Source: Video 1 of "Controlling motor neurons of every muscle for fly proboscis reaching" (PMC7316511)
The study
The authors describe the muscles, joints and motor neurons of the adult Drosophila melanogaster proboscis (the segmented mouthparts: rostrum, then haustellum, then the lip-like labella at the tip), and use genetic tools to activate or silence motor neurons and test what each muscle does.

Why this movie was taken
It is part of the basic anatomy, before any manipulation of neurons. A live fly, tethered with its head glued, was filmed in a synchrotron x-ray beam, which makes the body partly transparent so that parts inside the head capsule can be seen. Single panel, sagittal view, greyscale, no fluorescent marker; genotype not stated for this film. Proboscis extension was not triggered but filmed when it occurred spontaneously. Recorded at 3000 frames per second, shown at 1/100 speed and looped, so the same event repeats. In the later portion the authors add colour by hand: magenta = rostrum, green = haustellum and labella, red crosshairs = a joint. No scale bar or running clock.

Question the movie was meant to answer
During proboscis extension, which segments move, how far, and about what point?

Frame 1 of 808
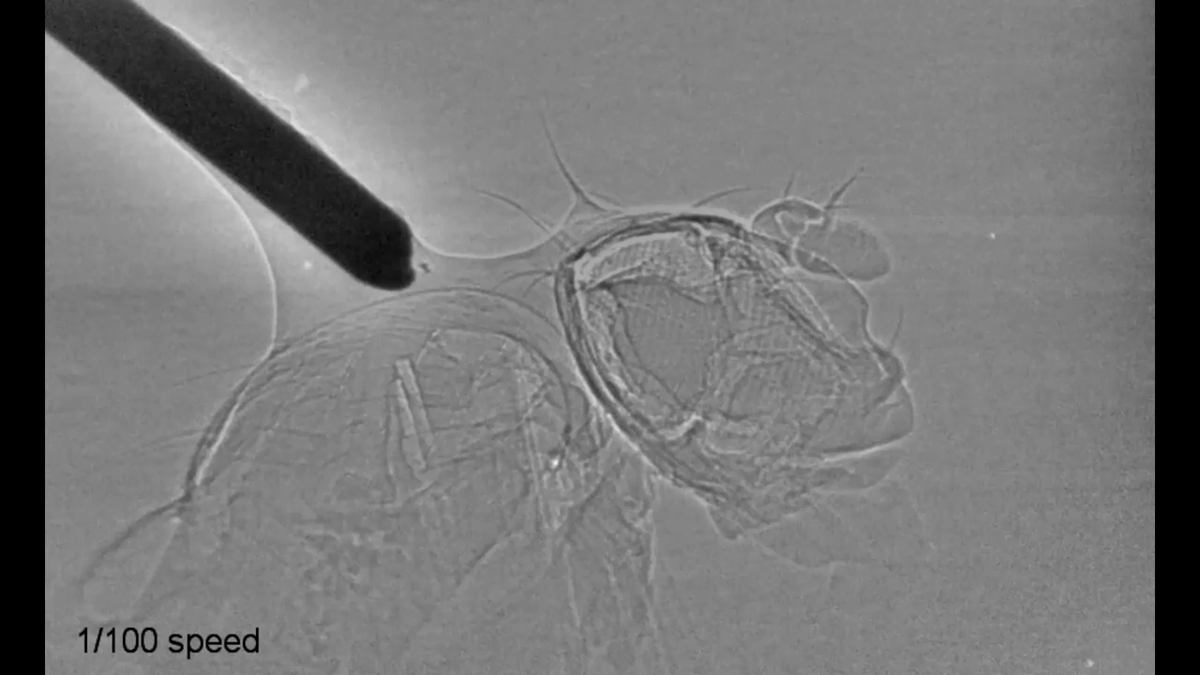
The fly's proboscis is a jointed feeding limb with no internal bones. The rostrum hinges on the head capsule, the haustellum hinges on the rostrum, and the soft labella form the tip that touches and takes up food. From other work, small paired muscles in the head and proboscis, each driven by very few motor neurons, swing these segments: protractors and extensors unfold them, and retractors and flexors fold them back. At rest the rostrum tucks into the underside of the head and the haustellum folds forward against it, which protects the mouthparts. Much of the rostrum's travel is therefore hidden inside the head, and x-rays can follow it there. With the head glued to a rod, any displacement of these parts relative to the capsule should come from the proboscis itself, so the film can test which segments rotate, how far, and about which point.

Here the proboscis appears to be at rest, or nearly so. Its parts lie compactly under the face, and no long haustellum reaches out from the head. The faint, thin outlines below the head are probably folded mouthparts or membrane, though a foreleg could overlap them. One frame cannot show whether any muscle is already active.

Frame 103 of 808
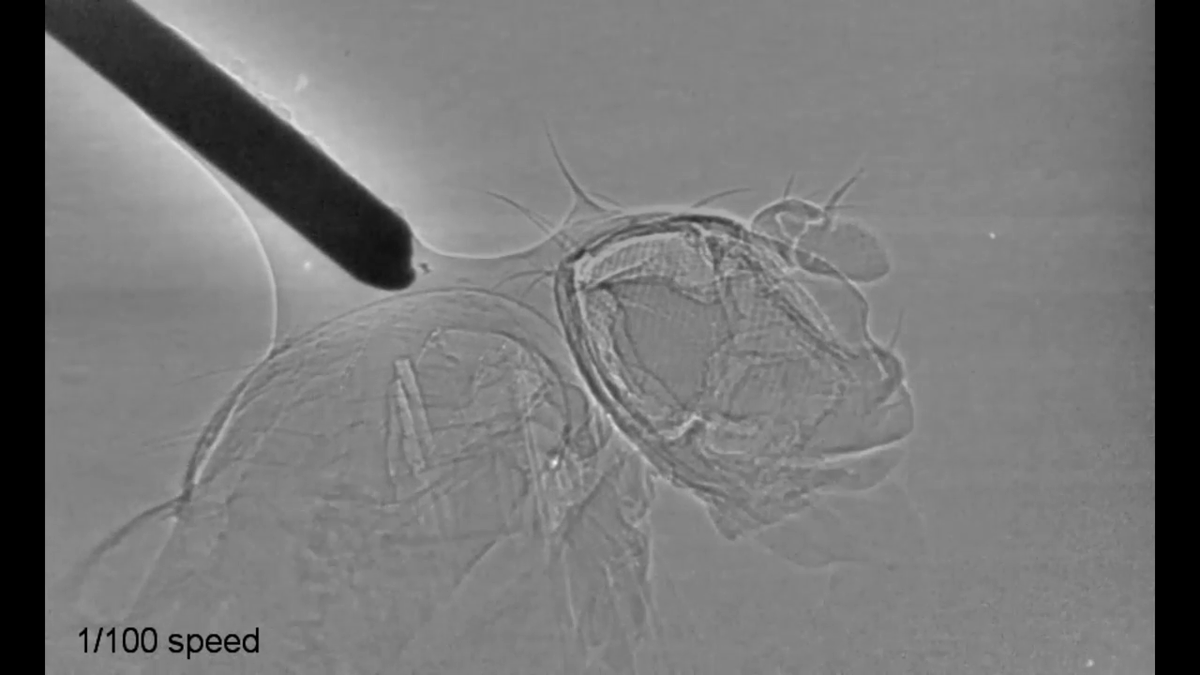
The fly begins to extend its proboscis: the rostrum swings out from under the face, and the film then cuts back to the stowed pose. If each movie frame is one recorded frame, the rostrum turns only about one degree in the first 9 ms, then ever faster, to about ten degrees by 34 ms. Its exposed front edge, below the lower face, moves forward and its bright lower border steepens, while the eye and antenna hold still, so the proboscis itself is moving on the head. The rostrum protractors are probably pulling harder than the retractors and elastic joints. In other work the motor neuron of muscle 9 lifts the rostrum (PMC5315463), but the film does not show which muscle is active.

The faint outlines beneath the head also travel forward and turn with the rostrum, so they are folded haustellum and labella rather than a foreleg. They advance farther than the turn alone would carry them. The sudden return just before this frame has no intermediate positions, so it is a cut and not a retraction.

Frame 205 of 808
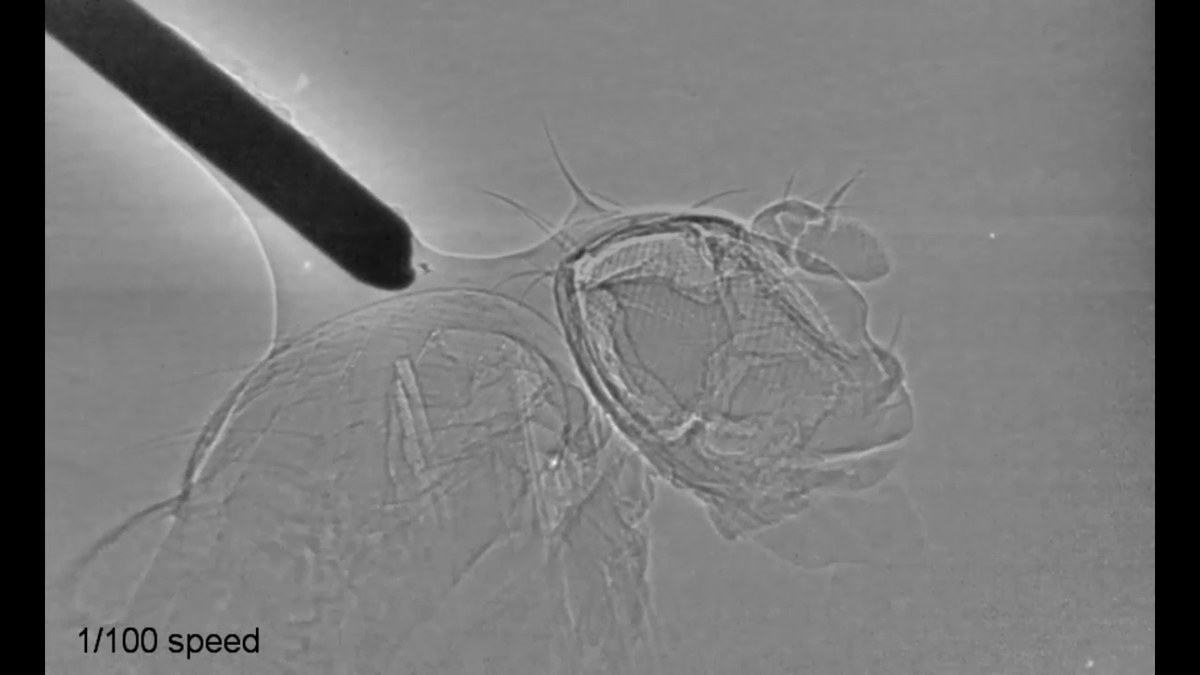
The fly repeats the same extension because the film has looped: over about 34 ms, if frames correspond, the rostrum again turns about ten degrees out from under the face, then jumps back to the stowed pose in a single step. The folded haustellum turns with the rostrum to within about a degree, so the rostrum–haustellum joint stays nearly closed. Protractor drive on the rostrum would produce this, with flexor tension or joint stiffness probably holding the fold. Being a replay, it does not show that the movement is repeatable.

The body is not wholly still. Folds over the lower thorax change and recur about every 13 frames, which is 4.3 ms or roughly 230 cycles per second, and a thin streak behind the thorax comes and goes with them. That is close to the wingbeat rate of about 200 per second reported in tethered fruit flies (PMC4339832), so the fly is probably beating its wings while it extends. The head and thorax outlines hold steady, so the wings are not carrying the mouthparts along.

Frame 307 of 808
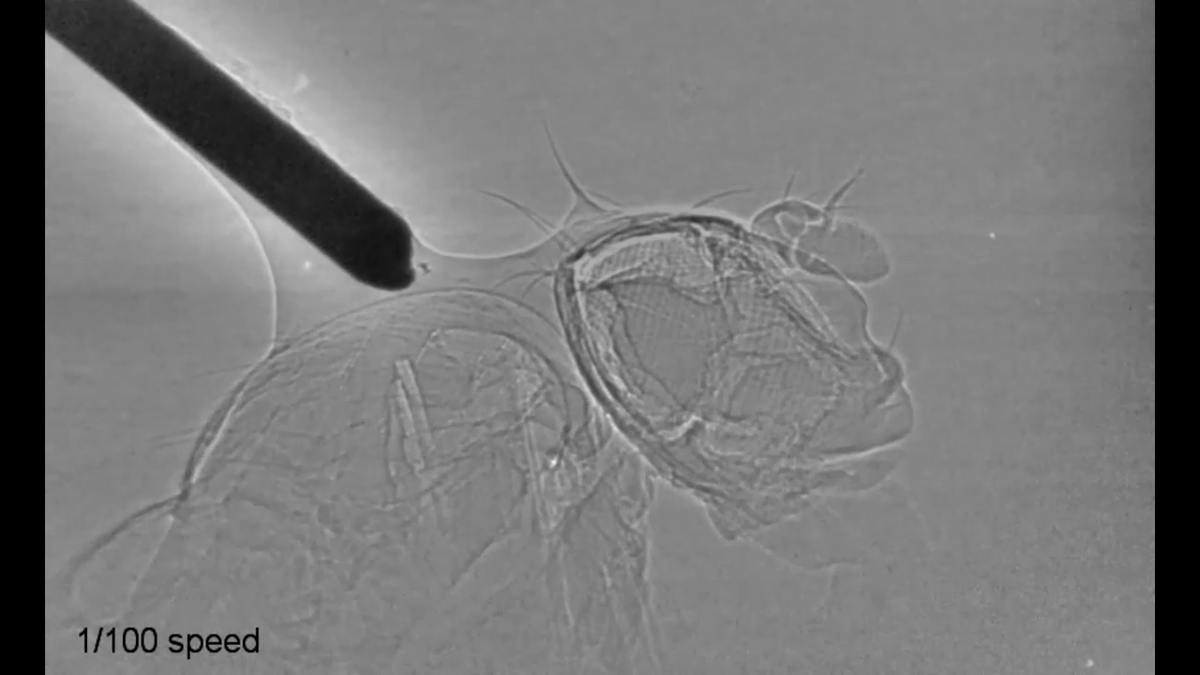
The fly extends the proboscis in a third showing of the same event: the rostrum swings about ten degrees on the head, carrying the haustellum with it, before another cut restores the stowed pose. The haustellum keeps nearly the same angle to the rostrum, yet the corner where it meets the labella moves farther forward than the rostrum's turn explains. The mouthpart tip is therefore also shifting outward along the haustellum's length. Soft labella unfolding, a small slide of the haustellum on its membrane, or slight inflation could all do this, and the film cannot separate them. Rostrum protractors are the likely drivers of the main swing.

The texture over the lower thorax keeps the same fast rhythm, which fits continued wingbeats. The steady head outline means that this rhythm is not moving the mouthparts.

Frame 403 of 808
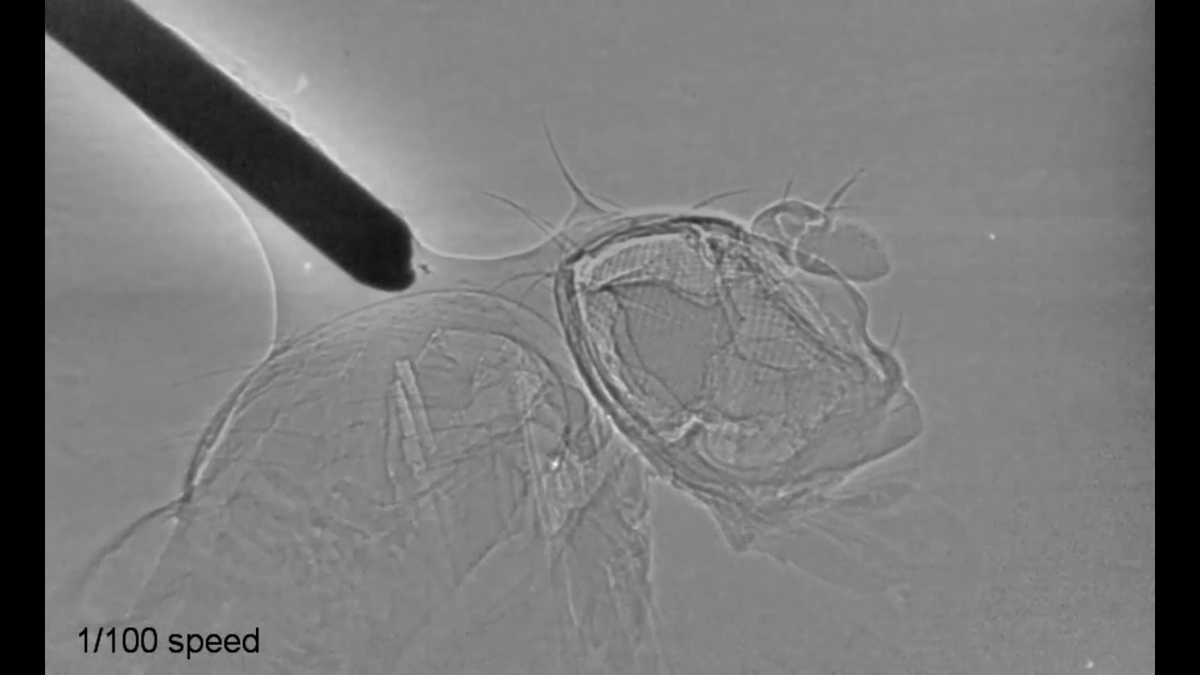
The fly moves its proboscis outward once more as the loop replays: the rostrum swings about ten degrees from under the head. Its exposed front edge moves forward, its lower border tilts, and the fainter haustellum and labella beneath it shift down and forward. Inside the capsule, the contours above the lower head margin also rearrange, while the eye and antenna hold still, so the displacement comes from the proboscis.

The turn is small at first, then builds steadily in one direction. Rostrum protractors are probably pulling harder than the retractors and elastic joints, tipping the rostrum about its hinge with the head. The haustellum is carried along, with no clear unfolding at its own joint. If frames correspond one to one, this took roughly 32 ms. Whether it becomes a full extension is not yet shown.

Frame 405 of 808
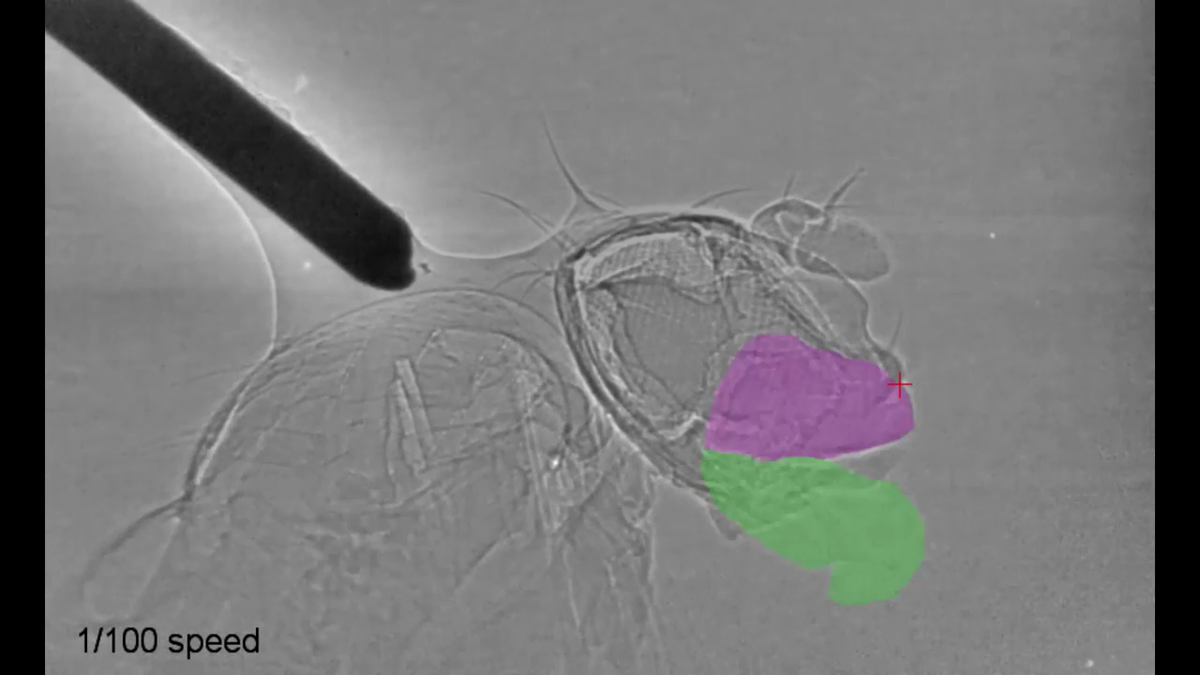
The fly did not perform a new movement here: the film has looped back to its start, now with the authors' tracing, so the slight withdrawal of the mouthparts since the last frame is a cut rather than a retraction.

The tracing shows how the limb is stowed. Most of the rostrum lies inside the head capsule, behind and above its marked joint at the lower front edge of the face. The haustellum attaches at the rostrum's opposite, rear end and folds forward beneath it, with the labella curling down at the tip. If the protractors turn the rostrum about this front joint, its buried rear end should swing down and forward, carrying the haustellum out of the head. The turn seen in the untraced passes fits that: its centre, judged from the rostrum's front edge alone, falls within roughly a tenth of the rostrum's length from the marked joint.

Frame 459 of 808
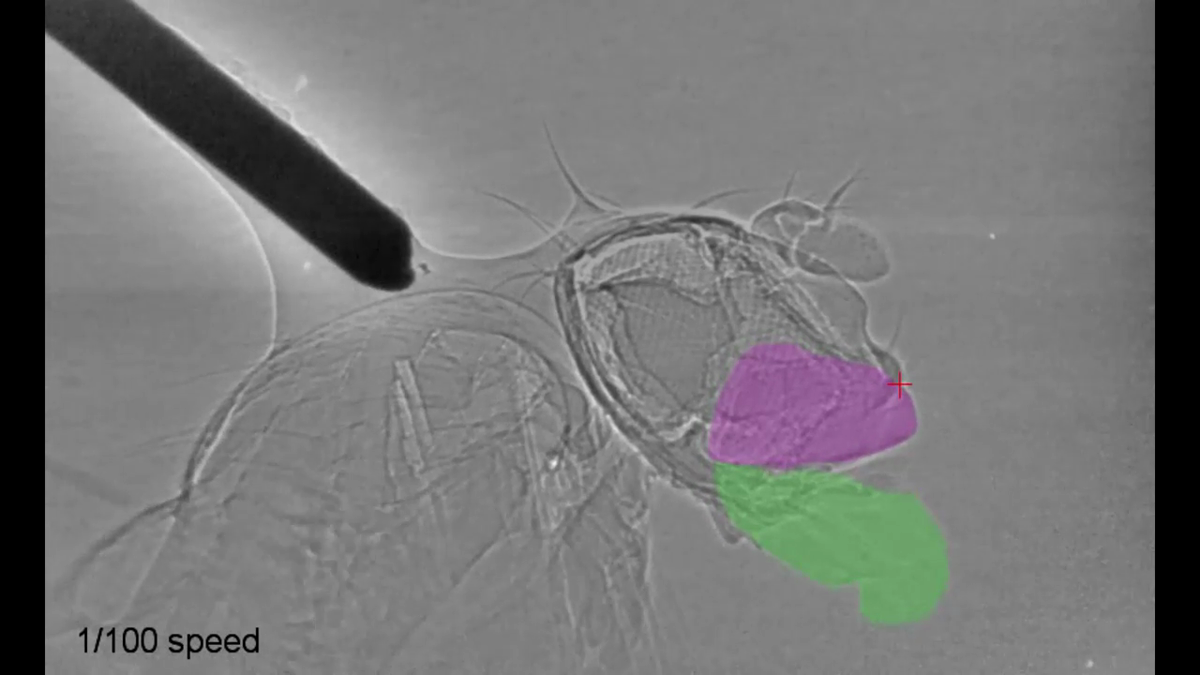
The fly is starting to extend its proboscis, with the labella moving outward ahead of most of the rostrum's turn. The tracing keeps the rostrum almost still at first, but its front edge in the film beneath is already turning slowly: about two degrees in the first 12 ms and nearly four by 18 ms, if frames correspond. The rostrum's buried rear end sinks inside the capsule, most clearly late in the interval, and the marked front joint stays fixed against the face.

The labella advance and drop about twice as far as this turn would carry them. Their extra travel lies along the haustellum's own length, and the haustellum turns by the same angle as the rostrum, so the rostrum–haustellum joint is not measurably opening. The haustellum may be sliding out on its soft membrane, or the labella may be unfolding or filling. Protractors are probably only beginning to drive the swing, and easing retractor tension could let the tip move early.

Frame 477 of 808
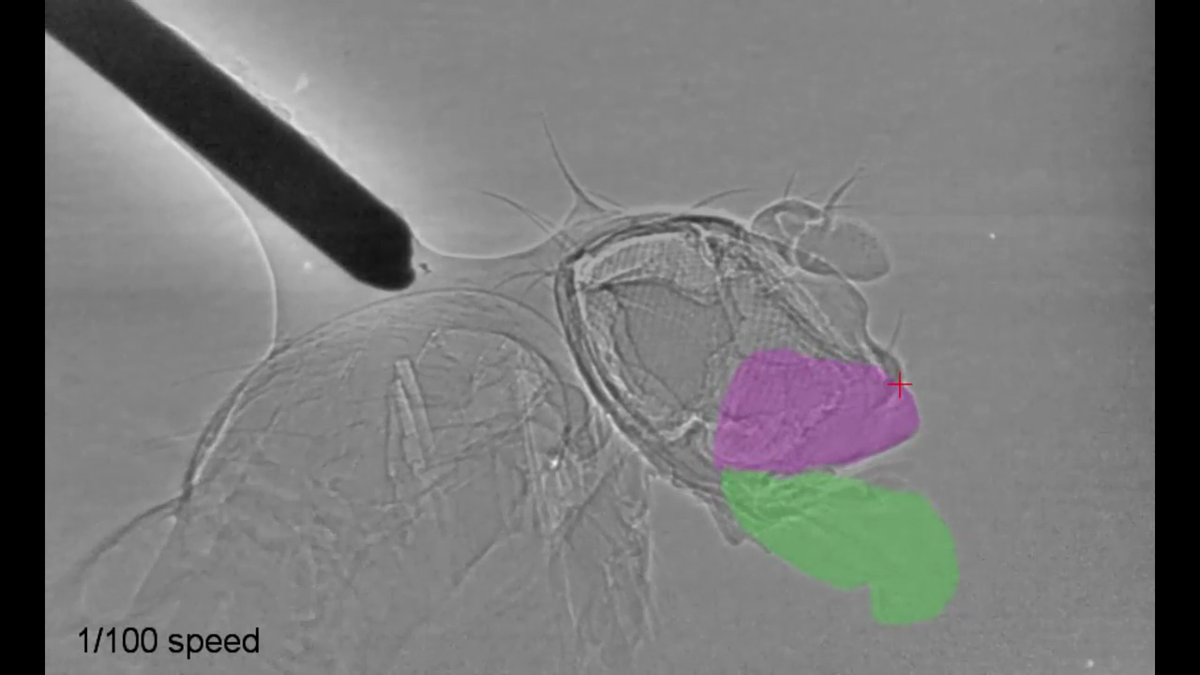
The fly's rostrum keeps turning about its hinge with the head. Its buried rear end sinks and slides forward inside the capsule, while the part below the marked joint edges forward and the joint and eye stay still. This amounts to about two to three degrees in roughly 6 ms, if frames correspond, so the swing is now faster than in the first milliseconds.

The haustellum and labella travel mainly forward, although the haustellum's base drops with the rostrum. That is close to what rigid carriage about the front hinge predicts, with only a little extra travel along the haustellum, and the rostrum–haustellum joint stays closed. The traced labella and rostrum advance in alternating steps, but the edges in the film beneath move smoothly together, so the steps say nothing about muscle order.

Rostrum protractors are probably now doing most of the work, with extensor drive to the haustellum still weak or opposed by flexor tension.

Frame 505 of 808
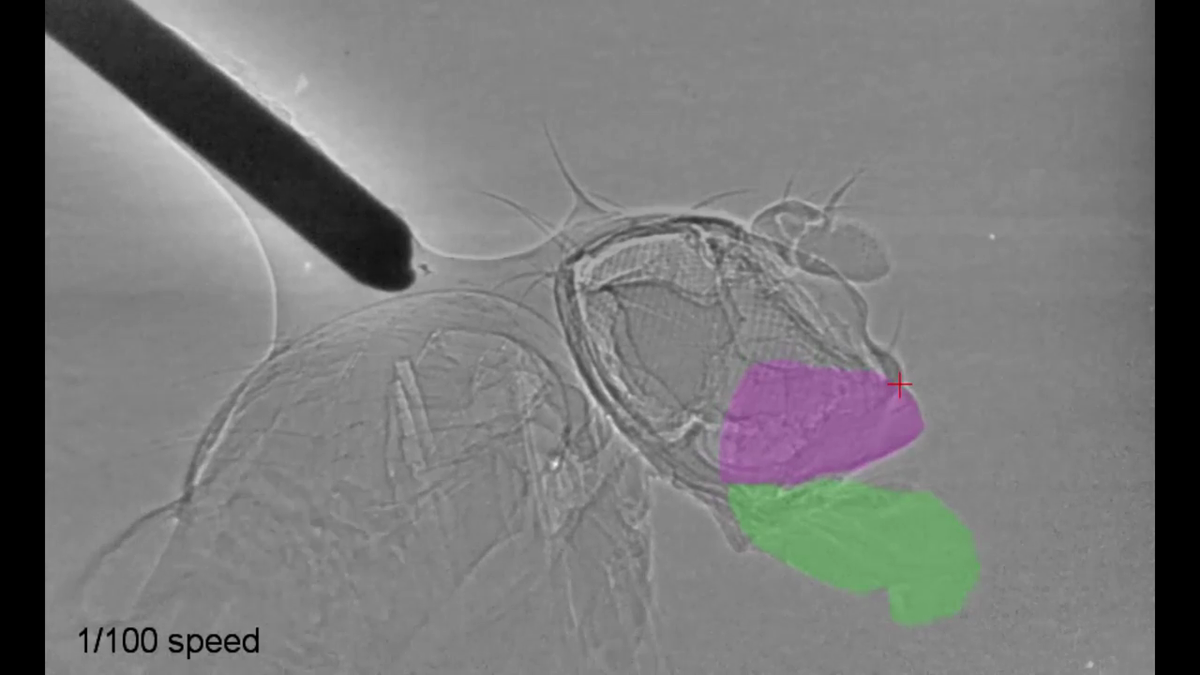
The fly continues its extension mainly by turning the rostrum on the head. The rostrum's front edge turns about three and a half degrees around the marked joint, which stays fixed against the face, while the hand-drawn rear end suggests nearer five. If frames correspond, this takes about 9 ms, so the swing keeps roughly the speed of the preceding interval, near 400 degrees per second.

The haustellum and labella ride along almost rigidly. The haustellum's base drops with the rostrum, and the labella advance with little descent, as expected for a part hanging below that hinge. The rostrum–haustellum angle barely changes.

Rostrum protractors are probably doing nearly all the visible work, while flexor tension or passive stiffness keeps the haustellum folded. Extensors could already be active without overcoming it. In sucrose-evoked extension, rostrum lifting also comes before haustellum extension (PMC5315463), which this still-folded haustellum would fit.

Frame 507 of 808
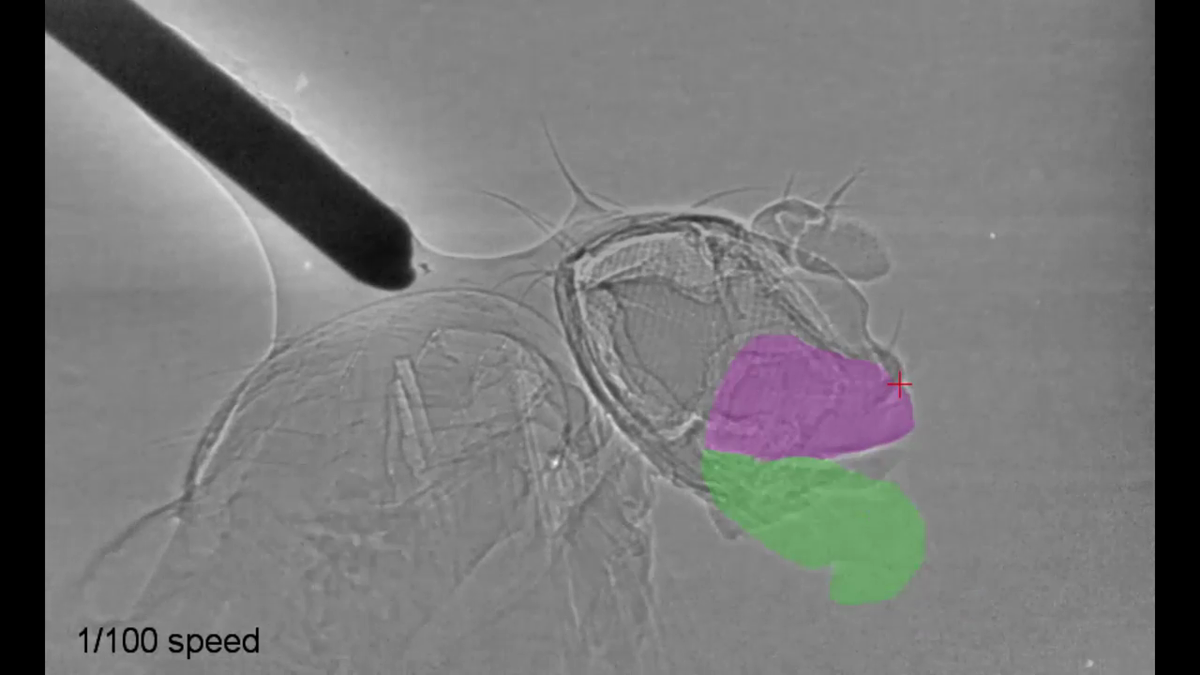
The fly did not snap its proboscis back between these frames. The film has looped again, since rostrum, haustellum and labella jump together to the stowed pose seen at the last cut, with no intermediate swing. One pass lasts about 101 frames, roughly 34 ms if frames correspond, and ends before full extension.

The cut brings the start and end of the movement side by side. Across the pass, the rostrum's rear end sinks inside the capsule by about ten degrees around the fixed front joint, as protractor drive would produce. The haustellum turns by nearly the same angle, so it stays folded against the rostrum. The labella nevertheless finish farther forward and lower than a rigid turn would carry them, by about an eighth of the rostrum's length along the haustellum. They may be unfolding or filling, or the haustellum may be sliding on soft membrane.

